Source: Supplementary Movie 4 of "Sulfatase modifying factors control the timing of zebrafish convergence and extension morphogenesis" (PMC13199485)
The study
The authors study convergence and extension, the cell movements that narrow and lengthen the embryonic axis, and test the part played by sulfatases and the factors that modify them. Sulf1 is an extracellular enzyme that removes 6-O sulfate groups from heparan sulfate.

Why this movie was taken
To compare cell movements in live gastrulae with different Sulf1 levels. Three labelled panels, left to right: WT control; sulf1 OE (overexpression by mRNA injection); MZsulf1-/- (maternal-zygotic full-locus deletion mutant). Nuclei were labelled with H2B-scarlet, filmed by spinning-disk confocal (100 µm z-stacks, one every 5 min) and tracked automatically with TrackMate in the dorsal hemisphere (dorsal and lateral cells). The lines are tracks, not raw fluorescence; colour codes each track's mean speed, with no colour key in the frames. The series is said to start at about 7 hours post fertilization. No clock or scale bar is printed. The third panel is black in the first frame; the reason is not stated. Panel orientation is not stated.

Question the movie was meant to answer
Does changing Sulf1 level affect convergence movements in the gastrula, and if so, how?

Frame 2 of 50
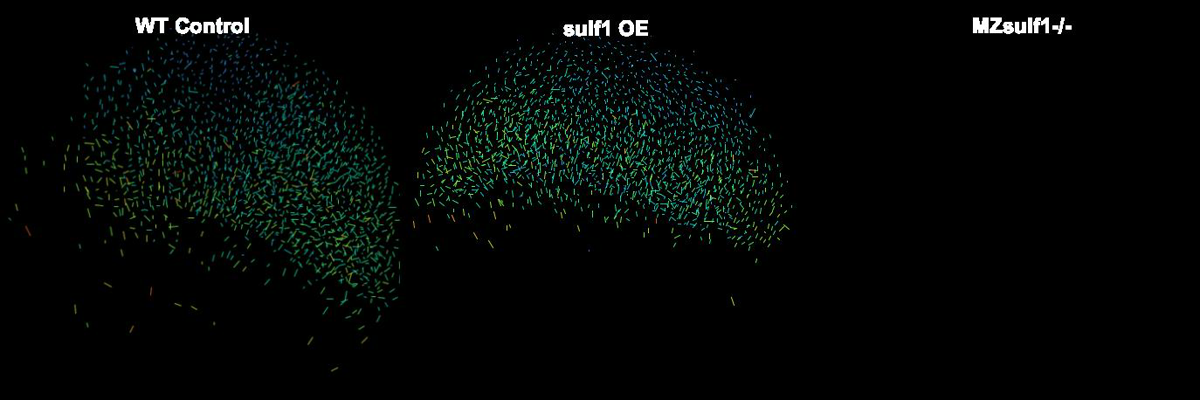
These are zebrafish gastrulae in mid-gastrulation, when the blastoderm spreads over the yolk (epiboly), mesendoderm internalizes at its margin, and lateral cells begin moving dorsally. Known from other work, lateral cells first migrate slowly and individually, then elongate mediolaterally and intercalate under Wnt/planar cell polarity signalling, which narrows and lengthens the axis. Heparan sulfate chains on proteoglycans such as Glypican 4 bind Wnt, Fgf and BMP ligands, and their 6-O sulfates help set that binding. Sulf1 trims those sulfates outside the cell, so excess or loss could alter the signals that polarize or guide cells; the experiment tests both.

At this point the wild-type and overexpressing embryos each carry a dense cap of nuclei that thins out at a curved lower edge, probably the blastoderm margin with the animal pole above. The few nuclei beyond it may belong to the enveloping layer or yolk syncytial layer. Each track is only a short step. In the close-up, many marginal steps run roughly across the edge, as epiboly would predict, while those deeper in the cap point many ways, so no collective convergence is readable yet. The empty mutant panel says nothing about its cells. Embryo tilt differs, so outlines cannot yet be compared.

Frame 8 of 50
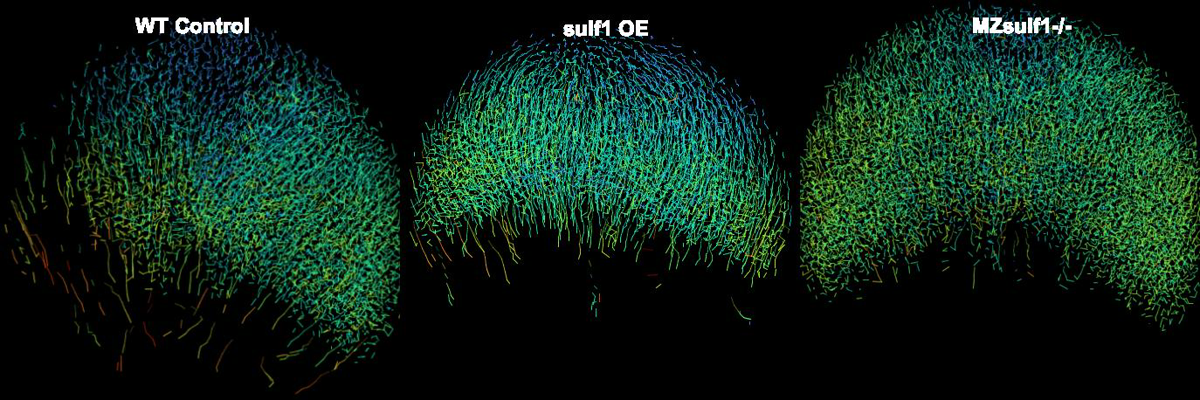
Epiboly now dominates what can be read in the overexpressing embryo. Its cells move in near-parallel streams along animal-vegetal meridians, and marginal tracks have lengthened vegetally past their starting edge. Tracks stay short near the presumed animal pole, as expected where spreading carries cells least. Wild-type cells also stream vegetally, but the newest steps high on both flanks lean inward, by roughly 50° from the vegetal direction on the dense flank and 20° on the other. Spreading alone should splay outward there, so this is probably early convergence, although embryo tilt could add to one side. Crossing tracks near the margin may come from internalized mesendoderm moving beneath epiblast.

The mutant embryo has a full cap of nuclei, so its earlier blank panel was a display gap. Its tracks look short and tangled, yet successive steps carry its upper cap vegetally almost as fast as in the overexpressing embryo. Cells lacking Sulf1 therefore share a direction, and the tangle probably reflects broken or mislinked tracks among densely packed nuclei. Their flanks lean inward by only 15–25°, while overexpressing flanks do not lean at all, so the convergence question is only beginning to open.

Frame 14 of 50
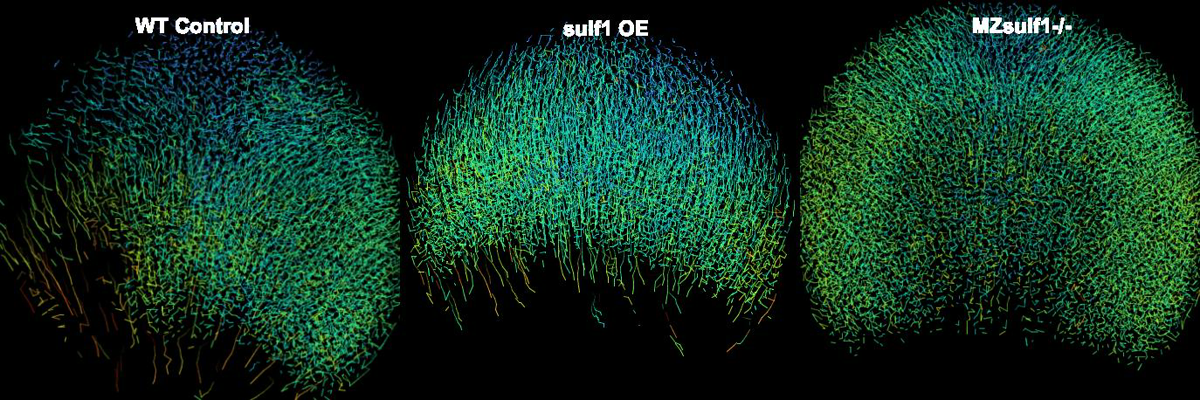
Convergence becomes readable in the wild-type and mutant embryos while epiboly continues in all three. High on both flanks, their newest steps lean toward a common line, by about 45° and 65° from the vegetal direction in wild type and about 45° and 30° in the mutant. That is opposite to the outward splay expected of meridians, and one tilt cannot easily turn both flanks inward. Overexpressing cells high on the cap still move along meridians on both sides.

The blastoderm margins advance by unequal amounts: the overexpressing margin gains about four-fifths of the wild-type distance and little more than half to two-thirds of the mutant's. Excess Sulf1 might slow epiboly, but stage or tilt could also explain it. Ahead of the wild-type margin, sparse nuclei keep making long, fast vegetal tracks, as enveloping or yolk syncytial layer nuclei would.

Mutant cells near the animal pole align in meridional streams. Toward its margin, a broad central zone holds short tracks between denser flanks. Its nuclei nevertheless move vegetally about as fast as flank cells, so the short tracks there are probably broken links. This zone, where both flank flows meet, may be the dorsal midline.

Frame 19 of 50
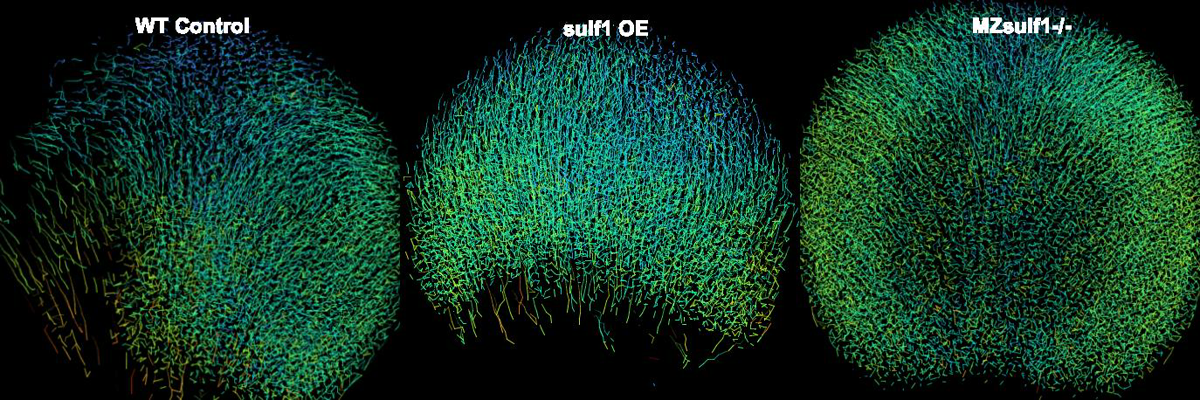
Convergence strengthens in the wild-type and mutant embryos. Cells high on both mutant flanks have built longer, coherent tracks, and their newest steps run inward as well as vegetally toward the central zone. This supports the idea that the zone is dorsal midline tissue with lateral cells approaching it, although central tracks remain short and mixed. Wild-type cells on the dense flank sweep obliquely in more orderly arcs, turning almost fully mediolateral high on the cap, and the opposite flank thins and opens gaps. That fits cells leaving for the dorsal side, though nuclei could also be leaving the imaged depth.

Overexpressing cells remain largely meridional, but by the end of the interval one upper flank begins to lean inward by about 20°, while the other hardly does. Excess Sulf1 may therefore delay mediolateral guidance or polarity, perhaps through altered heparan sulfate-dependent signalling. Its margin keeps its earlier pace, a little over half the wild-type rate, while the mutant margin fills nearly all the bare yolk in view. A younger stage or different dorsal orientation could still explain the contrast.

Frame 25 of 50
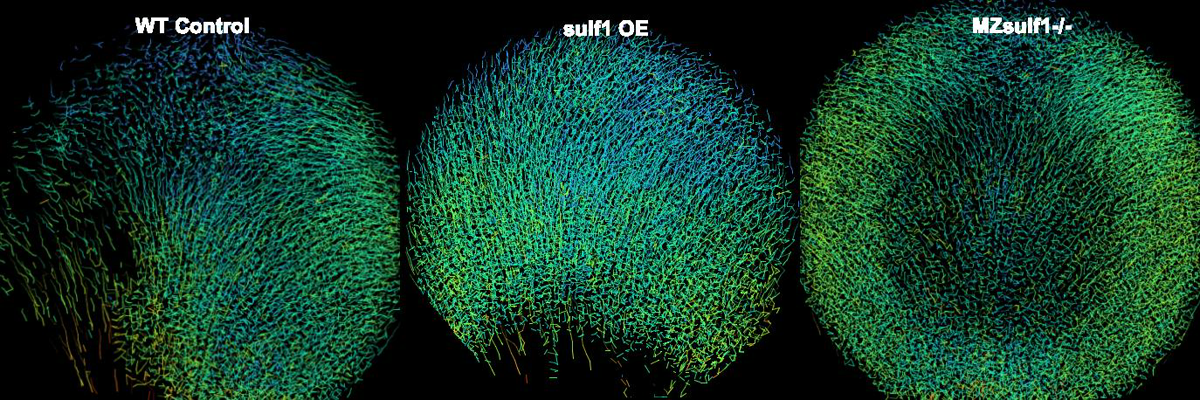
Extension appears in the wild-type axis: cells at its animal end stop moving vegetally and begin to move animally, while those farther down still stream vegetally. Converging dorsal cells thus start to part toward head and tail. Lateral cells on the dense flank keep sweeping in long, ordered arcs into the vegetal stream, while the opposite flank stays sparse, consistent with sustained dorsal convergence.

Convergence now starts in the overexpressing embryo. Its cells still stream vegetally, but cells high on one flank turn to nearly 50° from the vegetal direction and the other flank just begins to lean inward. Closer to the margin, inward lean is less telling, because meridians themselves converge below the equator. Many marginal cells make short steps across the stream, perhaps internalized mesendoderm moving mediolaterally. The margin keeps advancing over bare yolk, so a delay, or simply a younger embryo, would fit as well as weakened guidance.

Mutant cells high on both flanks keep slanting inward, so Sulf1 is probably not essential for convergence. Its sparse, round centre could come from a curved cell layer viewed face-on, but the meeting of both flows there supports a dorsal midline.

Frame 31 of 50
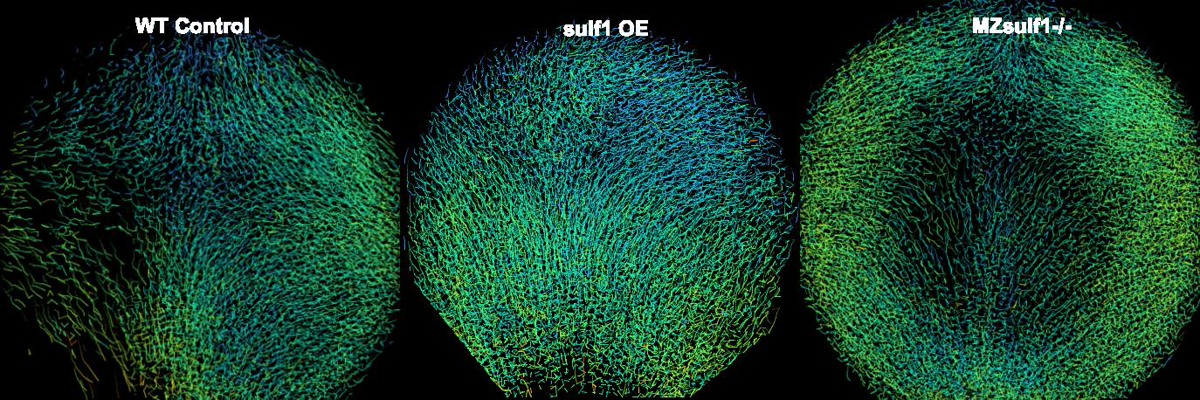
Convergence now shows from both sides in all three embryos, and axial cells part toward animal and vegetal ends in all of them. In the mutant and overexpressing embryos, cells at the animal end of the axis reverse from vegetal to animal movement early in this interval, about 9.2 hours after fertilization; in wild type, the animalward flow already spans roughly the upper half of the axis. In other wild-type gastrulae, a similar dorsal point of divergence sends cells anteriorly or posteriorly (PMC8481280), so this is probably extension.

In the overexpressing embryo, lateral cells have turned away from meridional paths. Their movement is nearly mediolateral on one upper flank and about 40° from vegetal on the other, and fans into a straight vegetal stream at the centre. Epiboly continues, as the blastoderm covers nearly all the bare yolk in view. Excess Sulf1 therefore does not abolish convergence; its later appearance could reflect delayed polarization or simply a younger embryo.

Wild-type cells on the sparse flank swing from mostly vegetal to oblique or mediolateral paths. Mutant tracks through the sparse centre become longer and more ordered, bending symmetrically toward a narrow axis, so cells lacking Sulf1 evidently still receive mediolateral guidance.

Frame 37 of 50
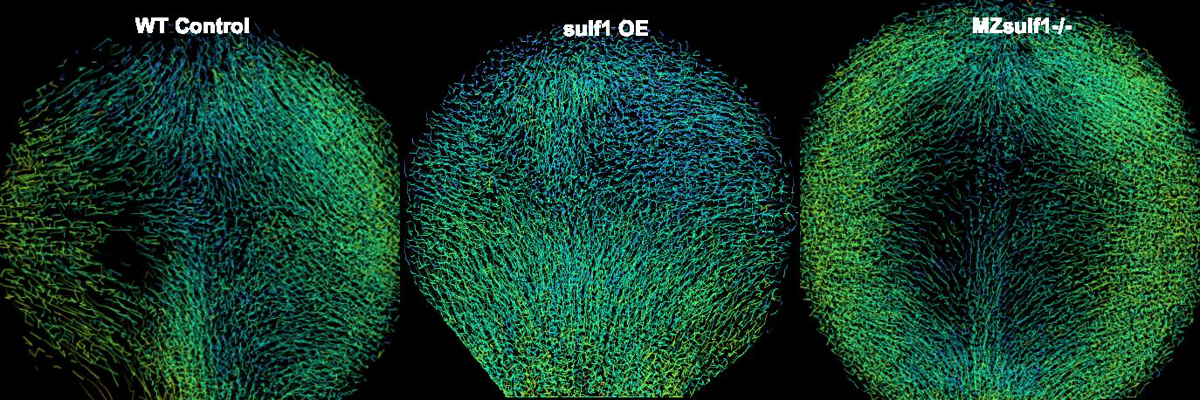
Extension continues alongside convergence in all three embryos, with the zone that separates animal and vegetal flows moving vegetally along each axis. Successive steps in the upper fan run animally, so it is not residual vegetal spreading. The mutant shows the split most symmetrically, with flank tracks bending toward both ends of a narrow axis around its sparse centre.

In the overexpressing embryo, short tracks mark a low-displacement zone at mid-height where the two flows diverge, while flank cells there move mediolaterally. Vegetally, ordered streams replace much of the tangled marginal zone, so excess Sulf1 still permits collective alignment. Its lateral cells nevertheless approach the axis at only about half to two-thirds of the wild-type and mutant rates, which fits weaker or later convergence.

In wild type, the sparse flank fills with nearly mediolateral tracks and its gap shrinks, probably as more lateral or ventral cells enter the imaged depth on their way dorsally. The stream beside it stays narrow. All three embryos share the pattern; any Sulf1 effect is therefore probably on timing or efficiency, though stage and tilt also differ here.

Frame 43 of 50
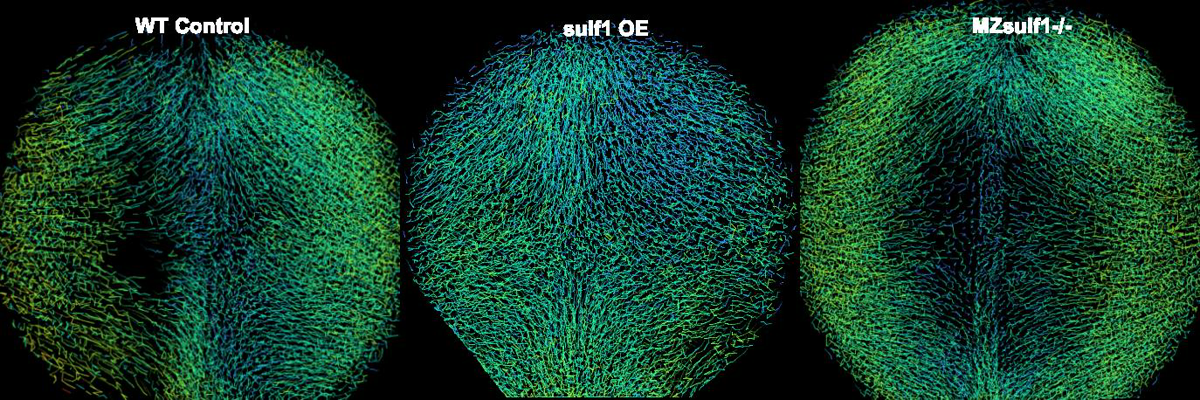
Extension strengthens in the overexpressing embryo. Over this interval its upper lateral cells swing from mediolateral movement to paths slanting animally at about 45°, while their rate of approach to the axis hardly changes. The parting zone between fans shifts vegetally as the animal fan enlarges, more than twice as far as in the other two embryos, and stays marked by short tracks. The vegetal fan gathers into a narrower, straighter midline stream.

In the mutant, cells along the axis form a sharper, straight band through the sparse centre, and dense flanks close in on it. This band may be forming notochord with its boundaries, where known mediolateral intercalation drives extension. Wild-type lateral cells likewise run mediolaterally into a narrow midline, although the gap beside it persists.

The overexpressing embryo still lacks such a sharp band at mid-height. Its flank cells approach the midline at roughly half the wild-type rate and more slowly than mutant cells, and its upper flanks carry the slower end of the speed code. Excess Sulf1 may therefore slow convergence, but stage and tilt may differ.

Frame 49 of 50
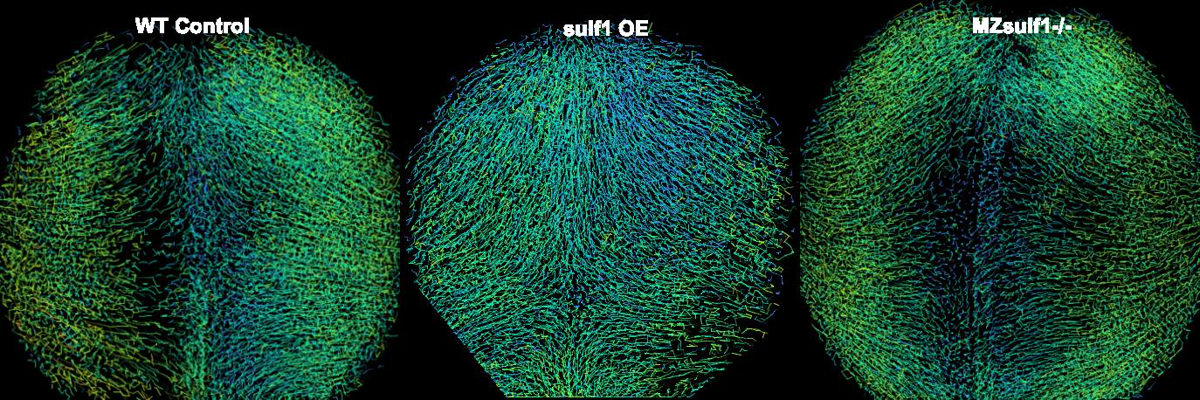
Convergence continues in all three embryos. In wild type, the gap that had persisted beside the midline closes to a dark strip as nearly mediolateral tracks from the flank reach across it, probably because lateral cells arrive and fill the space. Tracks along the wild-type and mutant axes stay short and are coded slower than the flanks. This fits cells losing net mediolateral movement as they join the axis, where local intercalation would take over; other wild-type gastrulae also show the lowest speeds at their dorsal centre (PMC7250581).

In the mutant, the dense flanks thin at mid-height while mediolateral tracks still lead to the axial band, consistent with dorsal departure, though cells may also leave the imaged depth.

The parting zone shifts a little further vegetally in both the wild-type and overexpressing embryos, while it stays nearly still in the mutant. The overexpressing embryo still lacks a sharp axial band, and its lateral cells approach the midline at about half the wild-type rate, with mutant cells in between. Excess Sulf1 may therefore delay or weaken convergence, whereas Sulf1 loss clearly permits it; stage and tilt prevent a firmer ranking.

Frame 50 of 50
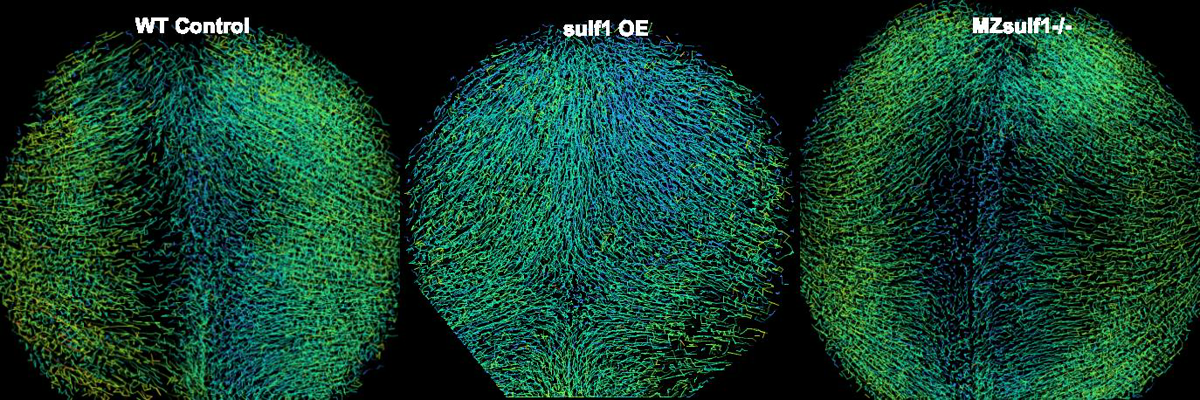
The cells keep the same flow in all three embryos over this last step, which is too short for a new phase of convergence or extension. Facing flanks show the remaining contrast: mutant lateral cells follow nearly mediolateral arcs, whereas many overexpressing cells still move obliquely within the broad animal fan, and those at its lateral edge make kinked, less aligned tracks. Wild-type and mutant cells still meet along a narrow axis of short tracks, while the overexpressing embryo ends without such a band at mid-height.

Convergence therefore proceeds without Sulf1, while excess Sulf1 probably delays or weakens it. One guess is that removing too many 6-O sulfates alters heparan sulfate's binding of Wnt or other ligands and blunts the cues that polarize cells mediolaterally. A younger or differently tilted embryo could look similar, edge curvature could distort tracks, and milder mutant defects would need measured dorsal displacement in staged embryos.

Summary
Zebrafish gastrulation combines epiboly, which spreads the blastoderm over the yolk, with convergence and extension, which brings lateral cells dorsally and lengthens the axis. Wnt/planar cell polarity and other ligands guide these movements, and heparan sulfate helps distribute them. Sulf1 trims its 6-O sulfates. Times assume one frame per 5 min from 7 hpf.

At about 7–8 hpf, vegetal spreading dominates, but upper lateral cells already lean inward on both flanks in wild type and mutant by 7.8–8.1 hpf (frames 10–14). Overexpressing cells stay on meridians until about 8.5 hpf, then turn inward on one flank by 8.9 hpf and on both by 9–9.5 hpf (frames 24–31). Axial cells begin to part animally and vegetally at about 8.9 hpf in wild type and 9.2 hpf in the mutant and overexpressing embryos, consistent with extension. By 10.5–11.1 hpf (frames 43–50), wild-type and mutant flank cells reach a narrow, slow axis. Overexpressing cells converge at about half the wild-type rate, in a broad, oblique animal fan without a sharp axial band at mid-height.

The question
The movie answers partly. Cells lacking Sulf1 clearly converge from both sides, at a time like wild type and late in the movie at about three-quarters of its rate. Excess Sulf1 does not abolish convergence, but probably delays and slows it: two-sided inward movement appears about an hour later than in this wild type, then stays slower. Explants in the companion movie agree: with excess Sulf1 they are still nearly round when wild-type and mutant explants have elongated. In Xenopus, excess Sulf1 also reduces explant convergent extension, probably through enhanced Wnt11b activity (PMC4379729).

One embryo per condition, with differing tilt and possibly stage, prevents firm ranking. Another wild-type embryo in this study converges from both sides only at about 8.4 hpf, so much of the delay lies within normal variation. The mutant's explant is marked as starting early, but earlier convergence than wild type is not evident here. Whether sulfation alters cell polarity, guidance or motility is not shown.

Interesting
1. The zone where axial cells part moves vegetally in all three embryos. In the overexpressing embryo it starts latest but moves fastest at frames 37–43. Excess Sulf1 may alter the balance of anterior and posterior flows, or the embryo may tilt or turn. Confidence is low to moderate. Test by mapping 3D velocities around the notochord in stage-matched, aligned embryos.

2. Wild-type and mutant axial tracks are short and slower than the flanks (frames 43–50). Cells may lose net movement on joining the axis, where intercalation takes over. I am fairly confident of the difference, less of its cause. Test with membrane imaging, neighbour-exchange counts and a notochord reporter.

3. The overexpressing margin advances at about four-fifths of the wild-type rate over frames 8–14 and a little over half over frames 14–19, so Sulf1 excess might also slow epiboly. Confidence is low, because a younger embryo fits equally. Test by measuring percent epiboly over time in sibling embryos injected with active or catalytically dead sulf1 mRNA.

